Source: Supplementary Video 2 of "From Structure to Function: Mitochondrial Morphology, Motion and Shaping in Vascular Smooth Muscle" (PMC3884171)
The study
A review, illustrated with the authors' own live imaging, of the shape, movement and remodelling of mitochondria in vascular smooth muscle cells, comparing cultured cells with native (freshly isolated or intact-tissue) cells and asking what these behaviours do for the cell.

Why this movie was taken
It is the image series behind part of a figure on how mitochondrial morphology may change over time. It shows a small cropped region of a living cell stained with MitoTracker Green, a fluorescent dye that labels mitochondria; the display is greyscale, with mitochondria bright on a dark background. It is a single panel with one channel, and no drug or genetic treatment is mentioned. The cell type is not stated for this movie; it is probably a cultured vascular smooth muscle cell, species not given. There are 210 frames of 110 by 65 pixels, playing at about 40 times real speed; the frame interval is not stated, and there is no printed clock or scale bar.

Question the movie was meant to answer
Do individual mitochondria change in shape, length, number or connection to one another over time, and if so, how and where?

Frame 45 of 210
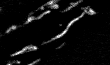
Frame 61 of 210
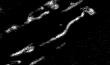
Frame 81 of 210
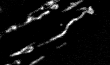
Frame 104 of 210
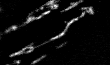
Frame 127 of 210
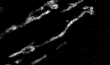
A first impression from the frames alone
A straight tip folds back, becomes an open hook, then packs into a round body on a straight shaft. Seen: the blunt tip withdraws, a second strand with a dim centre appears, the lower strand has a free end around frames 156-168, and the hook becomes a nearly filled ball by about 186-192 while the rest stays straight. Known: ring-shaped and spheroid mitochondria occur in stressed cells. Inference: this stepwise route suggests local coiling, perhaps by self-adhesion or motors acting oppositely on one tip, rather than swelling of the whole organelle or end-to-end self-fusion. One-end-only transformation argues for a local cause.

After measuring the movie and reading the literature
A mitochondrion's tip folds into a loop, then knots
In one living cell, one end of a rod-shaped mitochondrion drew back into a loop with a hole, the loop opened into a hook, and the hook packed into a round knob without taking up more dye; this full sequence was seen once.

The event is real, and it was seen once, in one mitochondrion. At the start the lower-left mitochondrion is a rod with a bright blunt tip. Between about frames 31 and 61 the tip withdraws 12 pixels, some 2.6 micrometres if the figure's scale bar is matched correctly. A second strand appears beneath the first, and a cut across the head changes from one peak to two. The strands part to enclose a hole, deepest at frames 96-156. From about frame 133 the bridge between lower strand and shaft weakens; by 181 it is almost gone. The free end then retreats about 5 pixels and the head becomes a round knob with a faint centre. The order is fold, eye, hook, knob. The shaft is straight but not inert: its far tip lengthens about 3.5 pixels.

Is the knob swollen or wound up? My first measurement suggested that dye moved from shaft to head. A check showed that this was the free end crossing the border I had drawn. With the border clear of that end, the head's dye is unchanged during packing, within half a per cent. The knob therefore does not grow by drawing in the shaft. This supports rearrangement of the hook, but cannot tell winding from the hook shortening into an indented spheroid. Such spheroids imitate rings in uncoupled cells. Nothing in the movie tests self-adhesion or opposing motors.

Evidence against a simple fold should be stated too. The lower strand first shows faintly along its length, the middle was already thick, and total dye falls about 11% during folding. The control on other rings gave no usable answer.

Video 1 shows the parts, not the sequence. One organelle loops twice: the first loop becomes a knob without a visible open hook, and the second opens to a hook and does not pack. Later it puts a tip out beyond its knob (frames 52-56), which suggests such knobs need not be final. The mitochondrion in the main movie is still knobbed when filming ends.

All five figures were opened. The paper names loops and draws rod to curve to ring, but its panels from this movie leave most or all of this mitochondrion out. The nearest work I opened filmed loops with tails that form, break and reform in gastric cells, and a review calls such shapes frequent in healthy cells. What remains new is modest: one resolved case of a loop letting go of the shaft and packing into a knob without more dye.

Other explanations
(a) Local swelling or shortening to an indented spheroid: about 10% for the whole event, perhaps 25% for the last step alone. For: one-end round body, dim centre, hole filling, and a limb that shortens. Against: an elongated eye with two narrow limbs, a parting free end, shaft not consumed, head dye flat. Flat dye does not exclude the hook itself shortening into a spheroid.

(b) A separate or already overlapping strand: about 8%. For: thick middle at frames 1-30, a spur, faint strand along its length. Against: it brightens as the tip draws back and no neighbour loses a matching piece.

(c) Lasting tip-to-side self-fusion: about 4%. The loop reopens.

(d) Focus or display artefact: about 3%. Brightness and sharpness dip modestly around frames 150-180, but shaft width is steady. The planned control on other rings in the field was uninformative.

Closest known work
Nearest: PMC12377718 (opened, passages). Live imaging of lasso (loop with tail) formation, tip-to-middle in control cells; in hypoxic RHOA cells lassos break, reform and sometimes become donuts; blobs are scored too. Same: a loop on a tail that can reopen. Differs: gastric cancer cells, read as fusion.

PMC5762872 (opened, passages): uncoupled mitochondria form ring-like bulbs at an end; volume EM shows mostly indented spheroids; some bent mitochondria shrink to rings. Differs: CCCP, tubule taken into an expanding bulb.

PMC11216622 (opened, passages): donuts and lassos occur frequently in healthy cells; some rings are indented spheroids.

PMC3884171 (source, opened): rod-curve-ring scheme and named loops.

PMC3172112, recalled as Liu and Hajnoczky 2011, could not be opened.

Left as new: one resolved series in which a loop lets go of the shaft and packs into a knob with no gain of dye.

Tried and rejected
My first head/shaft split suggested dye moving from shaft to head during packing. The border test shows this depends on where the border lies and vanishes for borders at s=10-13, so that claim is withdrawn. Summed limb length as a conservation test was discarded: its end finder followed the bright bend. Organelle dye falls during the fold against a varying reference, so it excludes a large gain but does not prove conservation. Solidity did not show the right-hand knot unpacking, so that is only an impression by eye and is not counted. Hole tests on other rings were dominated by background and gave no control. In Video 1 only hole hits on the organelle were used. In Video 1 the first loop seems to exist before its tip withdraws (frames 33-38), unlike the main event. Frame interval of the main movie was not recoverable, so no speeds. Ten searches used.

